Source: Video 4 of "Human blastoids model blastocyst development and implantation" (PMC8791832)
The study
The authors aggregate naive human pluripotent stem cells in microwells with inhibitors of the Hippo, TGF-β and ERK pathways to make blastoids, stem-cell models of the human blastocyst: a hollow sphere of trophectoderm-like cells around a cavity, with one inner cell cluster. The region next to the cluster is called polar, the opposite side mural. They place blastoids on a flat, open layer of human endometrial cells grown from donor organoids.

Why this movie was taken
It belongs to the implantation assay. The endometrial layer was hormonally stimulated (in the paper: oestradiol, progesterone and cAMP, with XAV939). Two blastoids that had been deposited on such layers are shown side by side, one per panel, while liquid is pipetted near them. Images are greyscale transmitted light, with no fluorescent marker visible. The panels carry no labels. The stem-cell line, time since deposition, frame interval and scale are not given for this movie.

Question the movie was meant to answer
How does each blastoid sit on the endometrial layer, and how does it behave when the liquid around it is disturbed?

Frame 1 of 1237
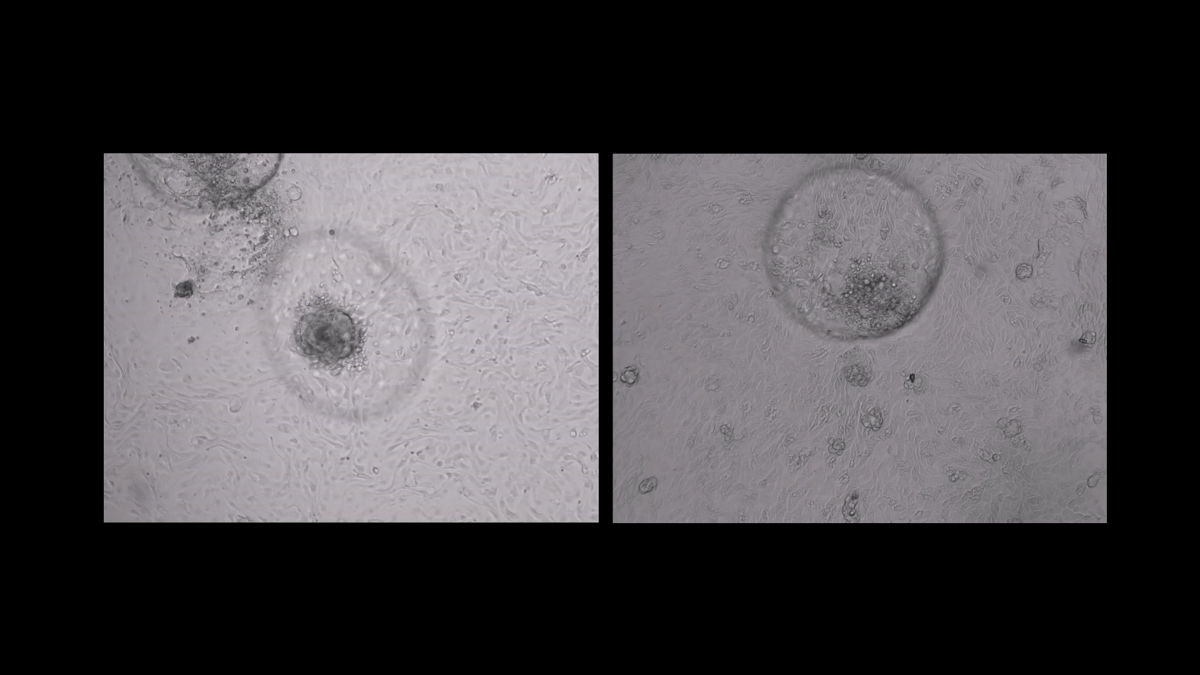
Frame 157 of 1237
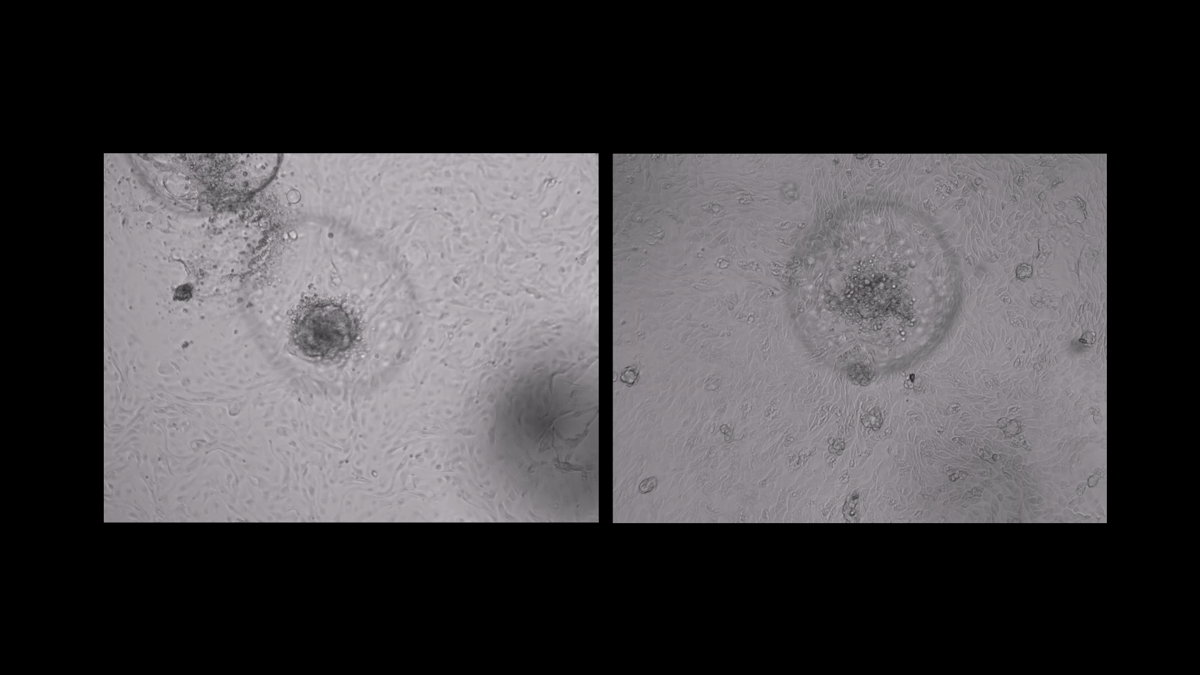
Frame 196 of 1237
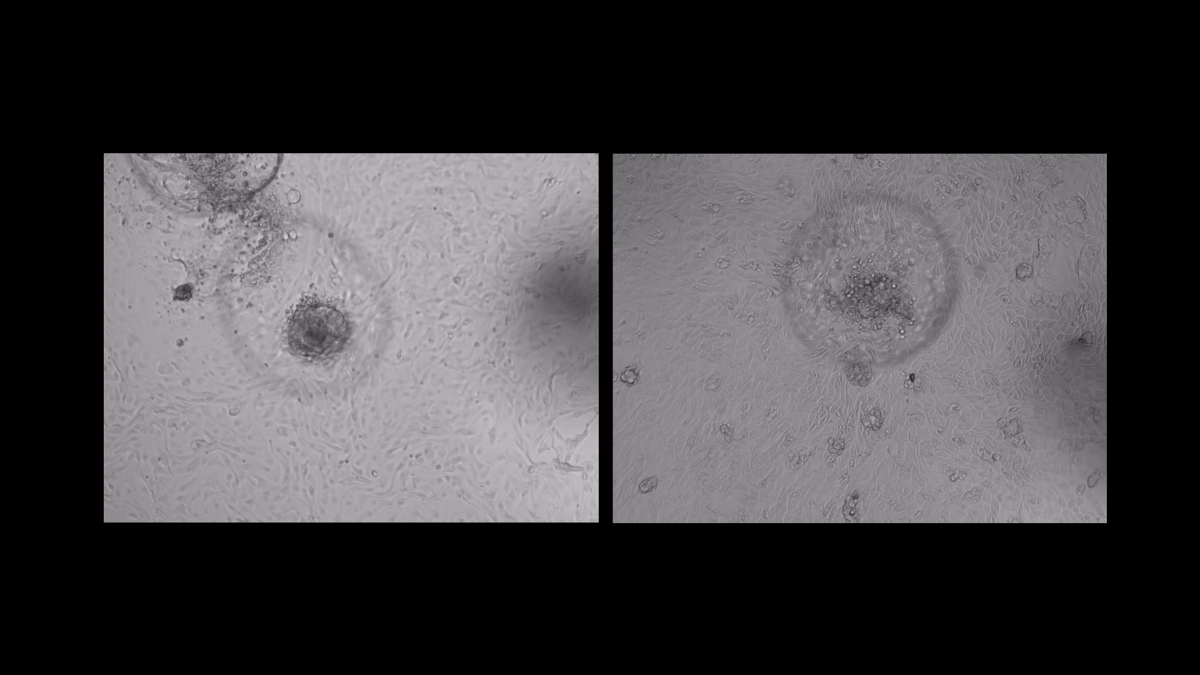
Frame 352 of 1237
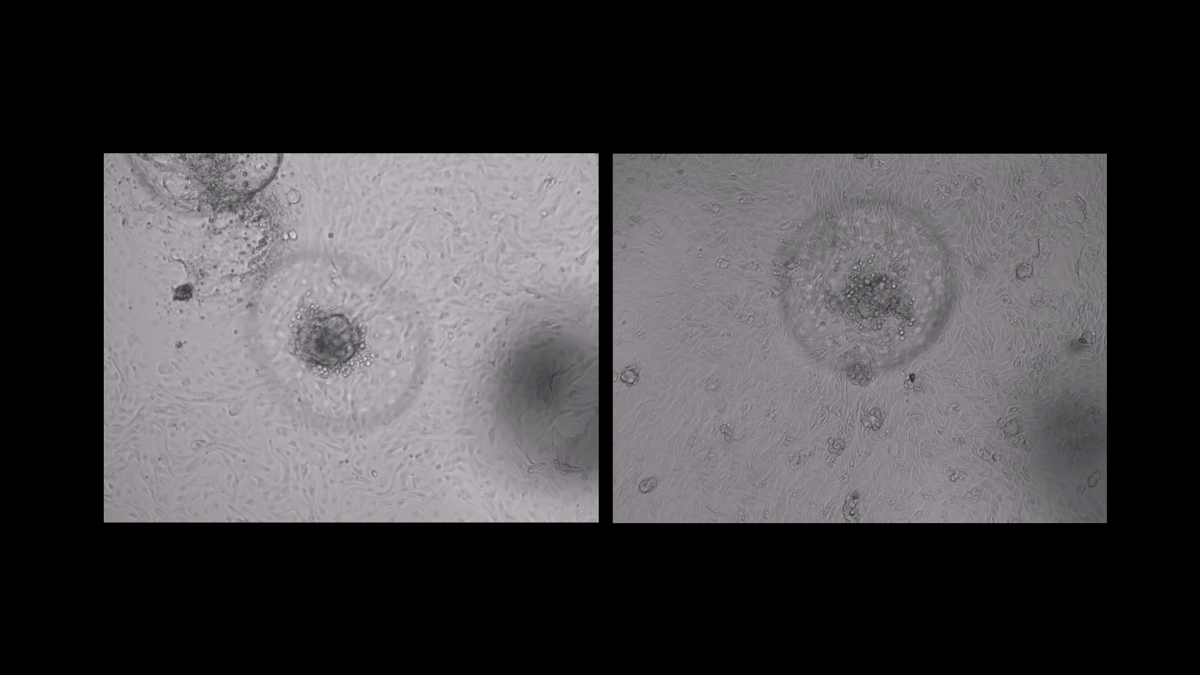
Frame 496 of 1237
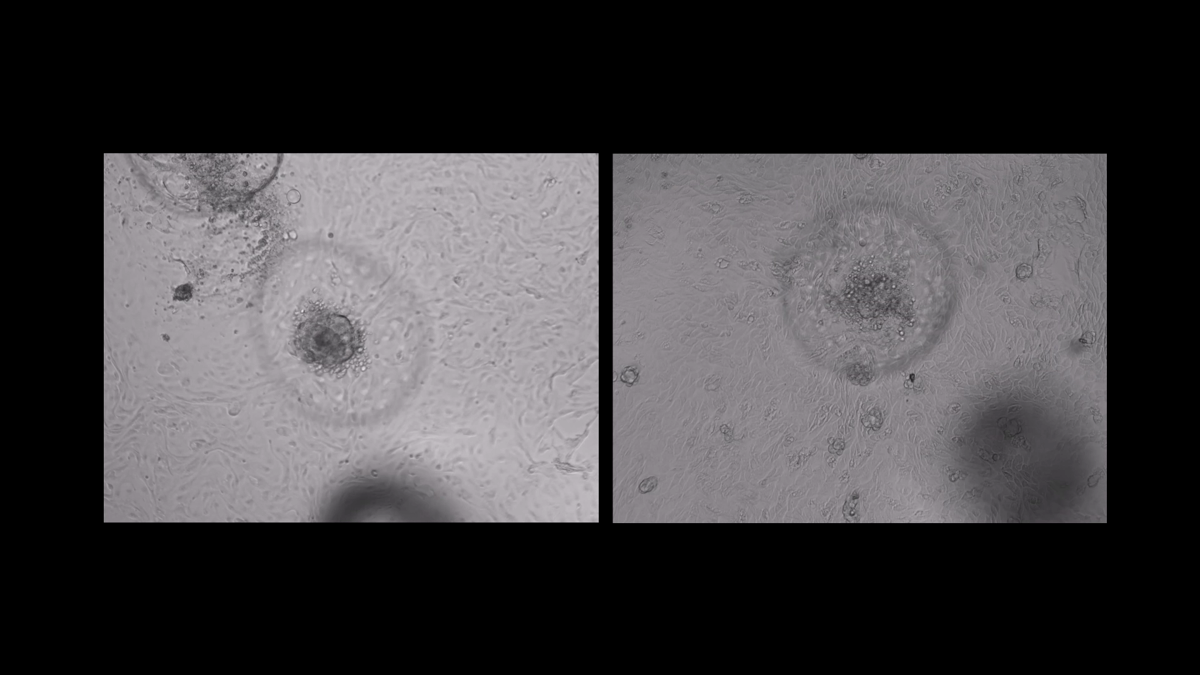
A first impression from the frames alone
Two kinds of polar contact: the left cluster follows each swing by about a third, the right cluster stays still. Frames: the left cluster shifts by about a quarter to a third of each cavity swing and returns to the same endometrial cells. The right cluster shows no measurable shift while its body leans by about a fifth of its width along several axes (958, 989, 1025, 1120). Geometry: a compact ball standing above a fixed small pivot would follow partly, whereas a flattened cluster spread against the layer would not. Inference: the left blastoid may be held by a narrow point contact and the right by a broader or flatter one, possibly two stages or types of early attachment. Weaker drag on the right is not enough as an explanation, because its largest leans still leave the cluster in place.

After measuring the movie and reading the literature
Two attached blastoids: one cluster tilts, one stays
When liquid is pipetted near two embryo models on uterine-lining cells, one model's inner cell ball shifts by about 29% of each swing of its vesicle, while the other's granular patch stays fixed on the layer as its vesicle sways; why they differ is not tested.

Two blastoids, one per panel, sit on stimulated endometrial layers while liquid is pipetted nearby. What the movie cannot give comes first: no contact area, cell identity, scale or time since deposition, and only one blastoid of each kind. Any statement about stages or types of attachment is untested.

The observation itself is firm. In 38 of 38 large swings of the left vesicle its inner ball follows (0.14-0.35 of the shift; 34 above 0.2). In 25 of 25 on the right the cluster follows by 0.01 or less. Over all frames the ratios are 0.287 and 0.008; at equal leans of 20-40 px they are 0.300 and 0.006, so weaker jets on the right are not a sufficient cause. A second way of fitting the wall gives the same values, and a synthetic 0.3 shift of the right cluster is recovered as 0.297. The right cluster is about as still as marks on the bare layer. The left ball returns to the same place throughout.

The simplest reading is height. In a tilting body, a part moves in proportion to its height above the contact. The left ratio corresponds to about 24 px, somewhat low for a ball 32 px in radius; the right means the tracked cells lie in the plane of the layer. This fits the reader's ball versus flattened cluster, but does not show a narrow contact: a tethered rolling vesicle would look alike. Nor is the right patch shown to be the inner cluster; it could be outgrowth or shed cells.

Several measurements go against a stronger account. The right patch is wider by texture (94 against 65 px) but not by darkness. I first thought the vesicle hinges around the patch edge; graded following appears in only 2 of 12 directions, so that is dropped. In Video 3 one of two blastoids has a scattered cluster while expanded and a compact one after collapse, so shape may reflect inflation rather than stage. Video 3 has no flow, so the ratio cannot be repeated.

The source paper describes both blastoids as polarly attached and challenged by pipetting; Fig. 4, Extended Data Figs 8-10 and the passages read do not compare them. The nearest opened paper, PMC13353414, describes compact then spreading adhesion of embryos and displacement by flushing. What remains new is a simple motion ratio, differing between two specimens. A side view with OCT4 and NR2F2 staining after calibrated flow, in many blastoids at known times, would decide the cause.

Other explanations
(1) Weaker jets on the right: excluded as sole cause; at matched 20-40 px leans ratios are 0.300 and 0.006 (repeated with a second wall fit).
(2) Tracking, drift or lensing artefact: about 3%; fixed marks, synthetic control and second wall fit agree.
(3) The right patch is not the inner cluster but outgrowth or shed granular cells on the layer, with the inner cluster lost, sparse or hidden: about 25%. For: grainy, paler, no moving ball. Against: the paper calls both blastoids polarly attached and the vesicle keeps swaying over it: the cluster centre is at most 52 px from the vesicle centre, radius 84 px. That covers the patch centre only; its edge may be uncovered.
(4) Flatness depends on inflation, not stage: about 30%, compatible with the best reading. In 1 of 2 blastoids in Video 3 the cluster is dim and scattered while expanded (frames 50-125) and compact and bright after collapse (frame 150 on; green area 1,488 px at frame 121, 7,182 at 151). Brightness and focus may also change.
(5) Left rolls on a loose tether rather than pivoting on a point: not separable, since rolling has the same first-order ratio.

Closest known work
All opened as passages. Nearest: PMC13353414 (2026): embryos on endometrial chips go from compact adhesion onset to adhesion spreading with larger contact area; human blastocysts attach via polar TE and unattached ones are displaced by flushing. Same: compact versus spread, flow as test. Differs: natural embryos, pass/fail displacement, no cluster-versus-vesicle ratio. PMC6562724: mouse blastocysts on Ishikawa cells, weak attachment flushed off versus stable; no inner-cluster motion. PMC10889356: blastoids placed ICM side to the endometrium, then flatten. PMC9398450: human embryo attachment to Ishikawa cells; spheroid attachment tested by plate agitation. PMC8791832 (source): polar attachment and outgrowth, no swing analysis. LEFT AS NEW: the measured following ratio and its difference between these two blastoids. Other search hits not opened.

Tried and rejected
Claim dropped: that the right vesicle hinges around the whole patch. The first tile map suggested a rim gradient at the lower right; at large leans in all directions it appears in 2 of 12. Corrected: my earlier statement that the vesicle never uncovers the patch holds only for its centre. Dropped: 'narrow' left contact. Low-pass darkness centroid on the right gave slopes of -0.08 to -0.15, probably pulled by the dark wall; a disagreeing measure, not used, and not a positive following. Left template correlation is only moderate (median 0.51) because the ball changes face; four of 38 left swings fell to 0.14-0.20. Left layer mark 2 was unreliable (median correlation 0.93 but 5th percentile 0.38) and unused. Checks returned nothing (probably time-outs); replaced by checks. No sign of looped footage in the pairs listed.

